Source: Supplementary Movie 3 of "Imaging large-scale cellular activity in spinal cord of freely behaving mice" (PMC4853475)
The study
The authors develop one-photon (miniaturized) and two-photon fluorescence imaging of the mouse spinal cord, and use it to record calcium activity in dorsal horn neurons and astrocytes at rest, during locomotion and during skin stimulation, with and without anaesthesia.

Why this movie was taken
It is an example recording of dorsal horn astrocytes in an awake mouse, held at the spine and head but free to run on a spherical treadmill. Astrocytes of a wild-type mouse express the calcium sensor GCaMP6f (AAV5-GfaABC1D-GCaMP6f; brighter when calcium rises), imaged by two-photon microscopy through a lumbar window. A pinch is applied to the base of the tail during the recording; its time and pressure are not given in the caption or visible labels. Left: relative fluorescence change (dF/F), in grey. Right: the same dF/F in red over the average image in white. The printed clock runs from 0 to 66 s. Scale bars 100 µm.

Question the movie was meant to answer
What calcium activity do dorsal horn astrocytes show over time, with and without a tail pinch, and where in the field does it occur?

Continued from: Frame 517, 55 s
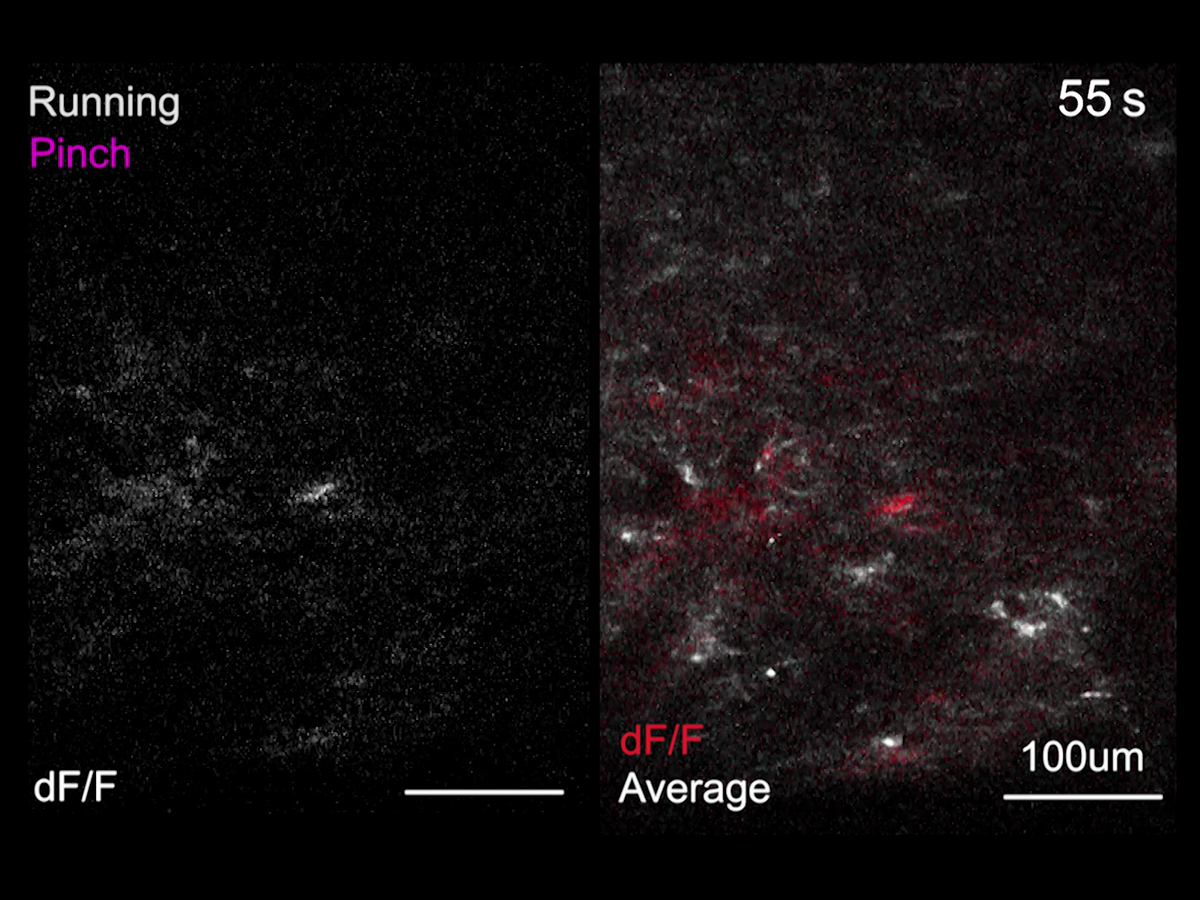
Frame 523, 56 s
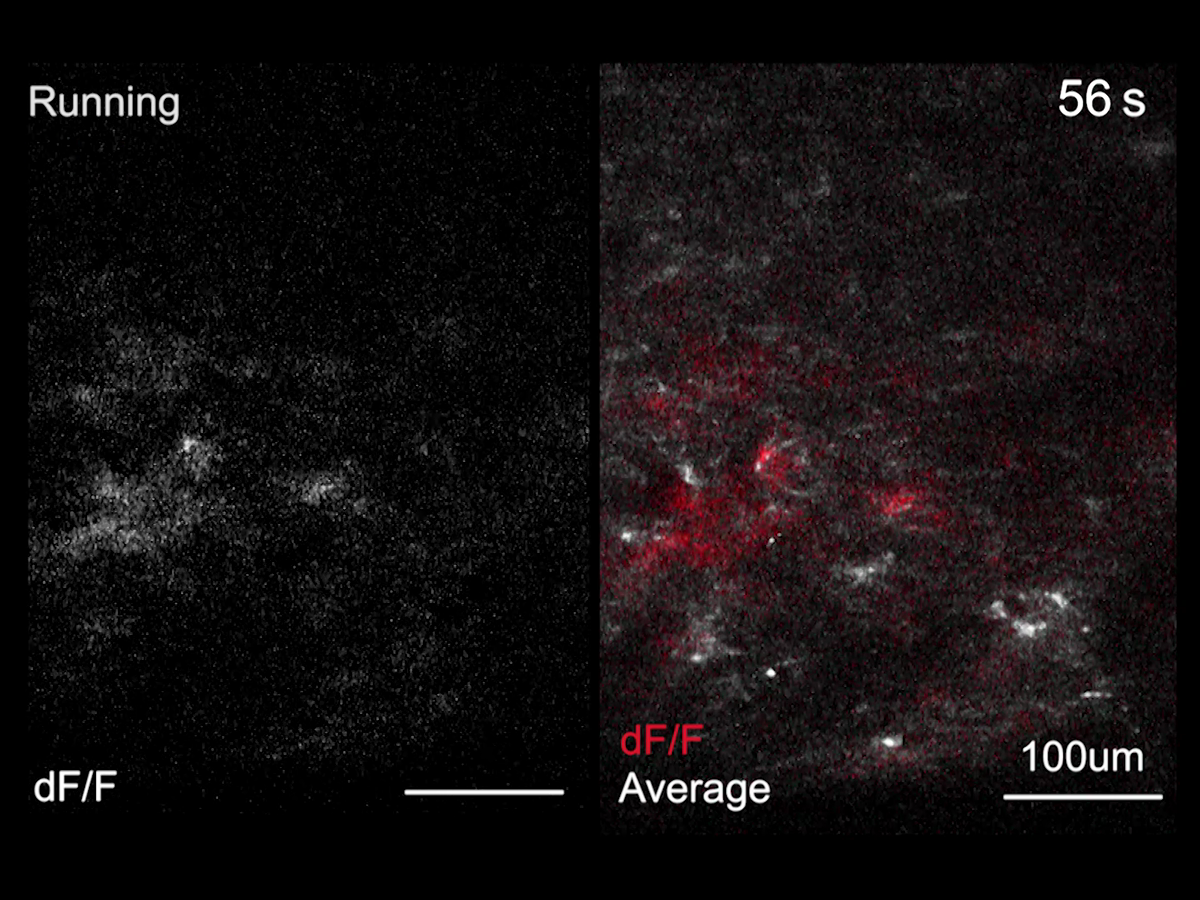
The astrocytes' regional calcium rise keeps building in fine processes even as the pinch label disappears, while running continues. dF/F strengthens within the tuft and in the neuropil below and beside it, where separate patches merge into an active area roughly 100 µm across; a dimmer patch above the tuft also grows. These regions intensify mostly in place, with no clear travelling front, so many branches are probably responding to a shared input rather than passing a wave from cell to cell. IP3-driven release, amplified by calcium acting on its own release channels, would explain a rise that outlasts the pinch label.

The streak that led at 55 s is levelling off, with a diffuse halo around it, and the patch near the lower bright bodies fades. These different time courses suggest local differences in release and clearance, and fit poorly with one uniform focus shift. The central cell and ring-like cluster are still well below their resting signal, as they have been since 53 s, so the displaced cord probably hides whatever they are doing. Running and pinch remain inseparable as causes in this recording.

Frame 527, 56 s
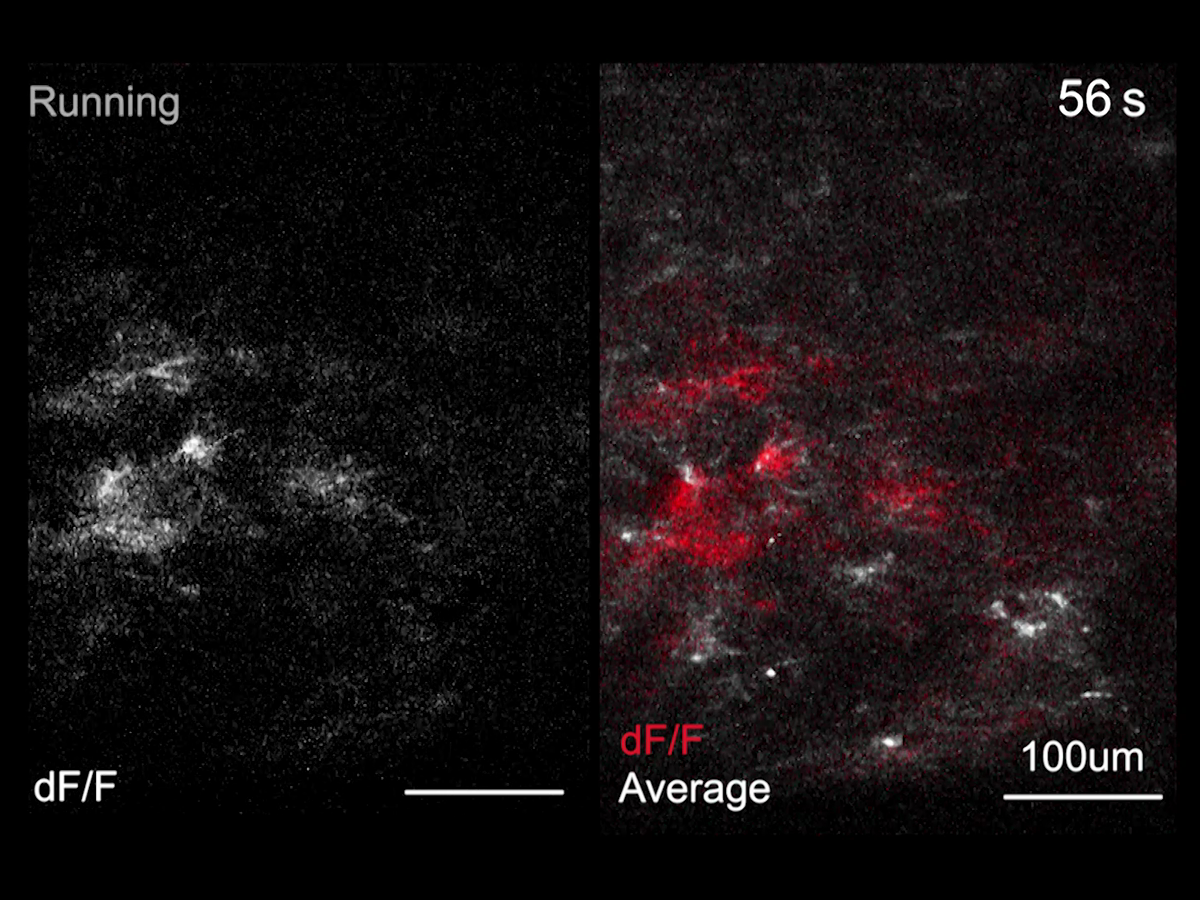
The astrocytes' calcium rise becomes visible in recognisable larger branches as well as diffuse fine processes, within less than a second. Above the tuft, a hazy patch gains a bright forked branch about 30 µm long, with weaker signal continuing along its line. The tuft's core also strengthens, as does an elongated patch beside the neighbouring bright cell, and the neuropil below that cell stays active. In other work, astrocyte calcium during locomotion starts in distal processes before reaching the soma (PMC10278990). This sequence fits that pattern, probably through IP3 receptors recruiting one another along the endoplasmic reticulum. The cord is still displaced at this moment, however, so a changing focal plane could also bring branches into view.

The streak that led at 55 s loses its compact core and becomes more diffuse, so local release there is probably past its first peak while neighbouring territories are still rising. All these regions were already faintly active, which still favours shared drive over a spreading wave. The running label begins to fade, but calcium does not fall with it. The ring-like cluster and central cell remain dimmer than at rest, so they cannot yet be judged.

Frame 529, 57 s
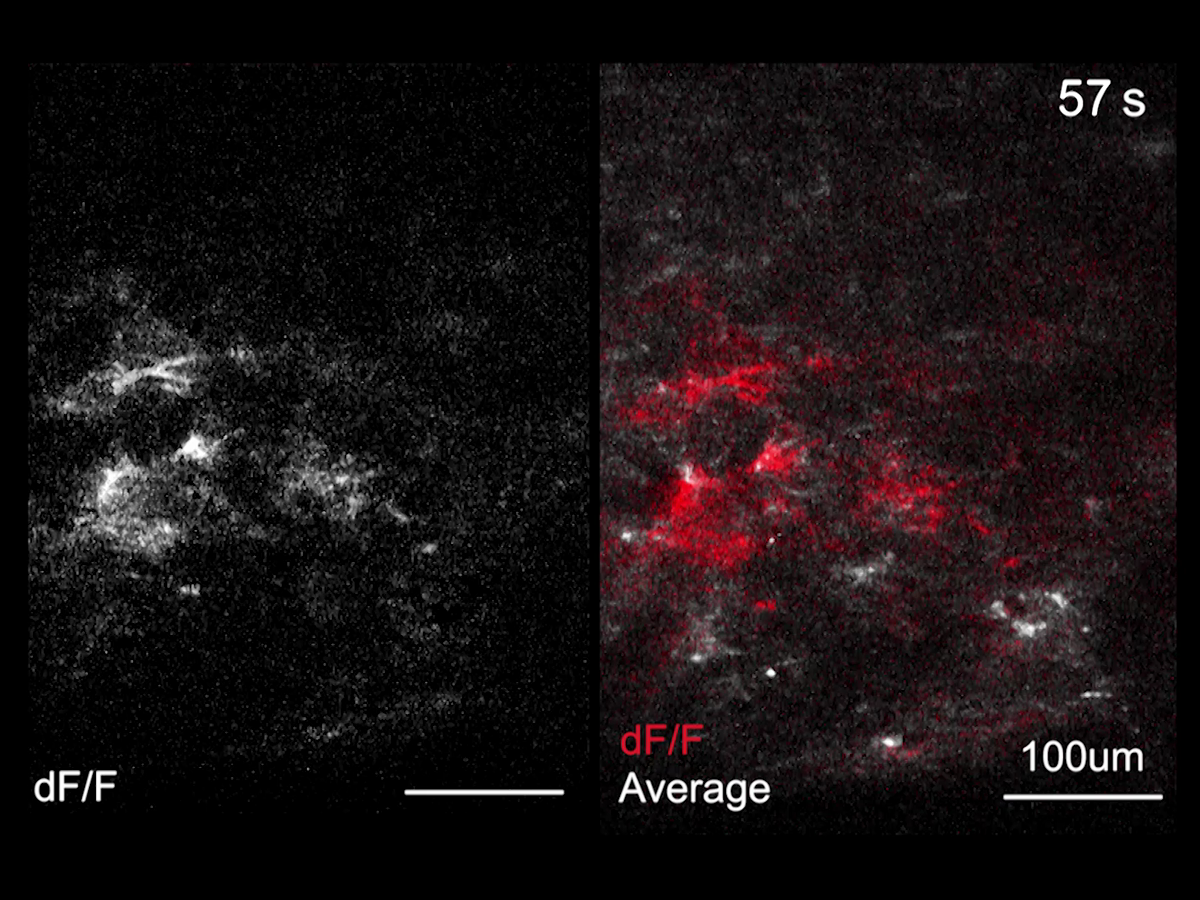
The astrocytes keep raising calcium after the running label disappears, and the signal is now concentrated in their larger branches. Above the tuft, the forked branch brightens and lengthens to about 50 µm, with several arms leaving a thicker stem, so one cell's main processes, perhaps with its soma, have probably joined the response. The tuft's core forms a compact, roughly 20 µm body, and a curved process beside the neighbouring bright cell stands out from its haze. Store release in these thicker compartments, where endoplasmic reticulum is more abundant, would fit. The cord settling after running could also sharpen them, though the forked branch gains intensity as well as outline.

The diffuse signal around the 55 s streak and below the neighbouring bright cell changes little or becomes patchier, so fine processes there may be at their plateau. Small spots, 10-15 µm across, strengthen at separate sites beyond these regions, without a continuous front linking them. The bodies of the ring-like cluster and central cell are still below their resting signal, so it is too early to say whether recruitment stops short of them.

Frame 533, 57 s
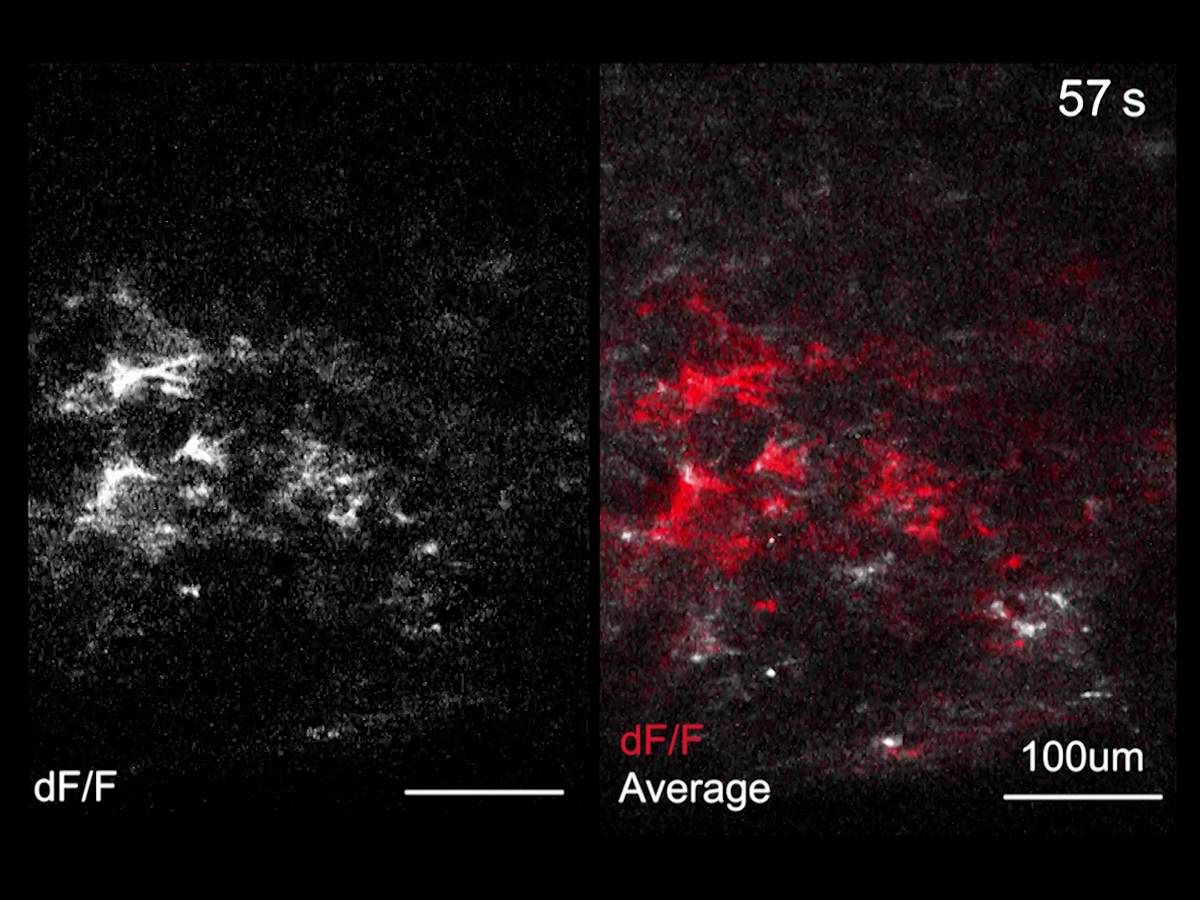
The astrocytes are now passing from diffuse calcium in fine processes to signal held in thick branches and probably a soma. Above the tuft, the forked branch gains a roughly 20 µm wedge where its arms converge, which was dimmer moments earlier. This progressive change looks like calcium reaching a cell body from its branches, as seen in other work, with IP3-driven store release probably sustaining it.

Beside the neighbouring bright cell, the curved process becomes angular and branched while the neuropil below it starts to fade, so clearance in fine processes may already be outpacing release. The tuft's core becomes less compact. Around the 55 s streak, haze condenses into short, bright segments, suggesting renewed release there rather than a simple decline. The cord is still settling after the run, so a moving focal plane could contribute, but it would have to affect neighbouring sites differently.

A small spot and faint patch emerge at the ring-like cluster's edge, near the focal event of 47 s, so that cluster is now weakly involved. The central cell's body is only regaining its resting level.

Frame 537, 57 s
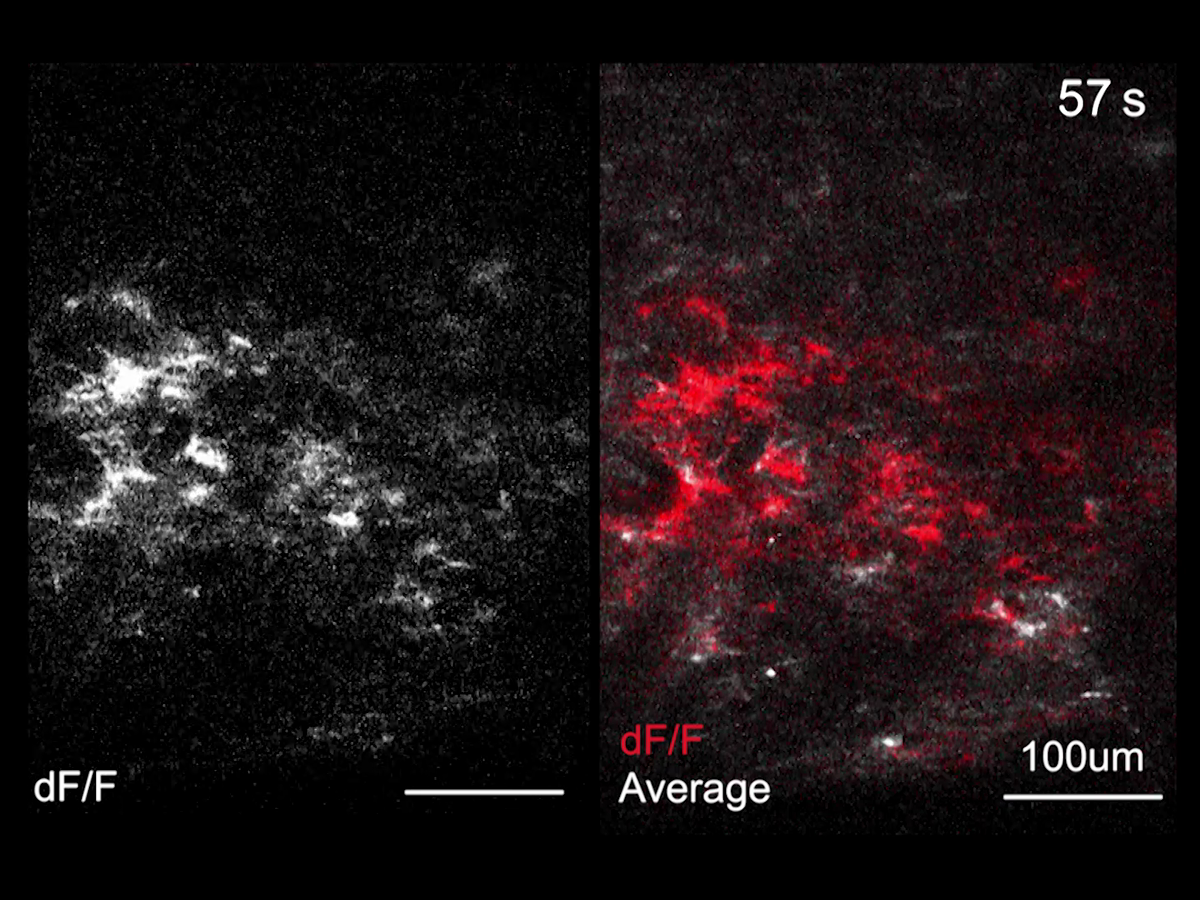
The astrocytes are concentrating calcium in cell bodies and thick processes while the response reaches further across the field. Above the tuft, the wedge where the forked branch's arms meet fills into a rounded body about 25 µm across and nears its maximum, as its arms dim and break up. That strengthens the case for a soma being recruited, probably by store release there while the branches begin clearing calcium, although the focal plane returning after the run could also blur the arms.

The tuft's core becomes compact and bright again, and beside the 55 s streak one segment intensifies into a spot about 20 µm long, so release is renewing locally. The neuropil below the neighbouring bright cell keeps fading, leaving mainly its branched process active.

The ring-like cluster's involvement grows, with several patches and a short process now active along its edge, and a separate distant patch also strengthens. The central cell joins weakly, rising above rest together with the neuropil around it. Sites 250 µm from the first neuropil to respond reach half their maximum only about a second later, in patchy order and far faster than astrocyte-to-astrocyte waves usually travel, so staggered responses to shared input remain likelier than a wave.

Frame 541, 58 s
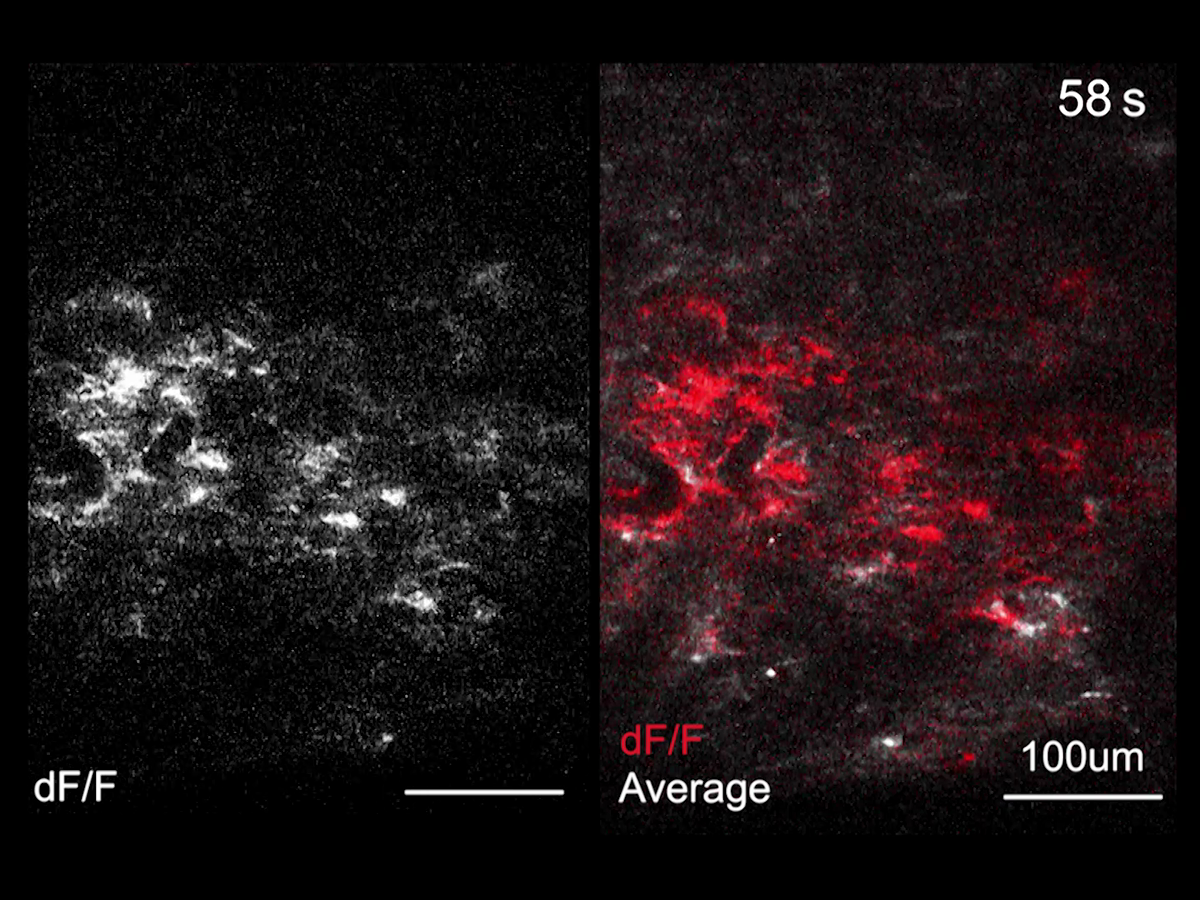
The astrocytes' response is at its widest, covering nearly 40% of the field, and shifts across it as the earliest territory declines while later sites still gain calcium. The neuropil below the neighbouring bright cell and the branched process beside that cell have lost a third or more of their peak, so pumping into stores and out of the cell probably exceeds release there. The probable soma above the tuft is only just past its maximum, and the tuft's core stays bright.

Near the 55 s streak, the surrounding haze fades but the bright segment persists, and a separate spot about 15 µm across beside it strengthens steadily. At the ring-like cluster, scattered edge activity condenses into one bright patch, probably a thick process or part of a soma. The central cell is now more than twice its resting level.

Active processes outline a dark oval between the tuft and the neighbouring bright cell. It is dark in the average image too, so it is probably an unlabelled neuron or vessel that astrocyte branches wrap. The mixture of rising and falling sites fits staggered local release better than a wave or one uniform focus shift.

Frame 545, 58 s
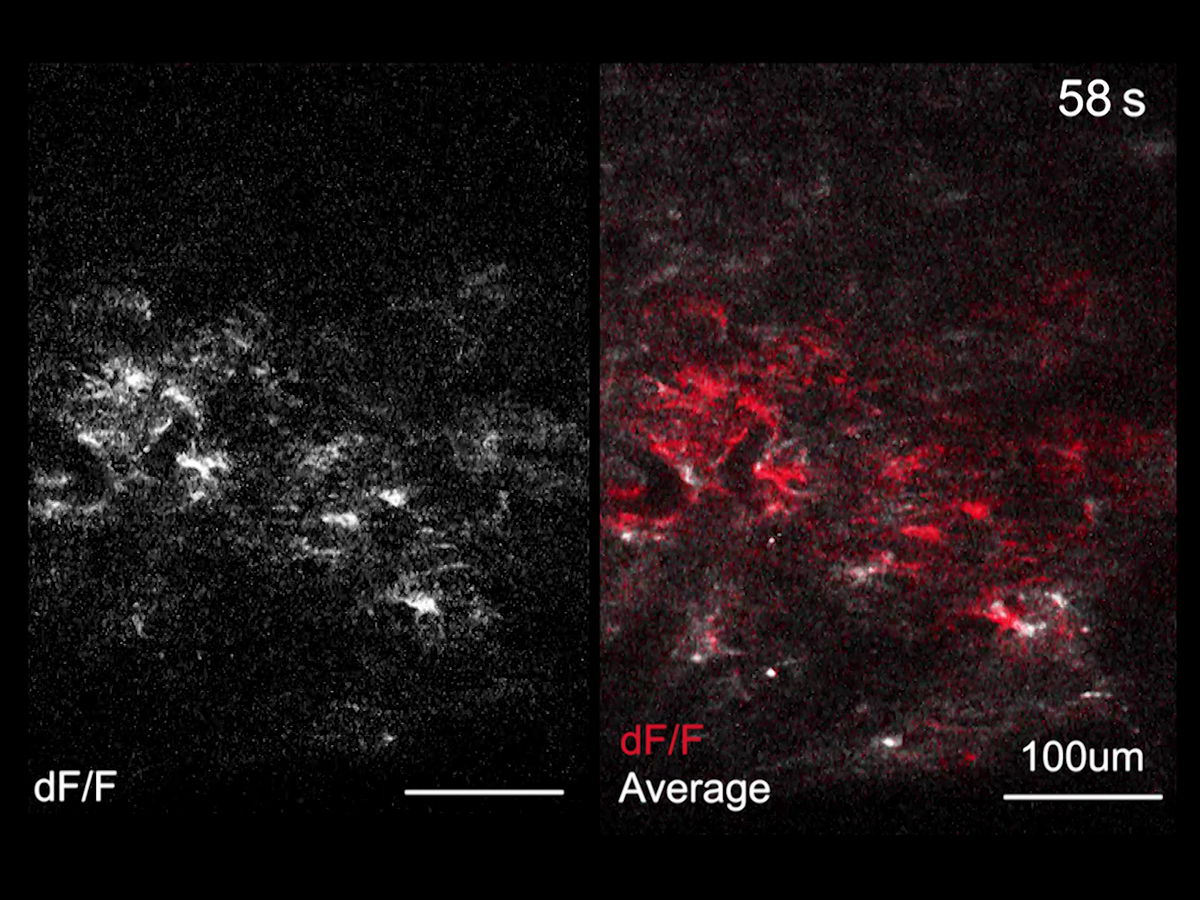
The astrocytes are losing much of their diffuse calcium signal while a few thick processes and probable somata hold or gain theirs, so the regional response is waning unevenly. Above the tuft, the probable soma has lost about a third of its peak and breaks into fine strands. Calcium return to stores and extrusion probably explain this. The patch beside the neighbouring bright cell has nearly gone.

The tuft resists the decline: its core becomes a branched body about 30 µm across, still brightening, whose arms follow the curved processes seen there in the average image, as the spot just below it fades. At the ring-like cluster, the active patch strengthens and shows short arms, as if one cell's soma and main branches were filling. The central cell reaches its maximum, about three times its resting level but far below the brightest sites. The segment near the 55 s streak begins to dim, the spot beside it holds, and a short process below them stays weakly active. The bright bodies are no longer below rest, so the cord has probably settled. Late sites outlasting early ones continues to fit staggered local release.

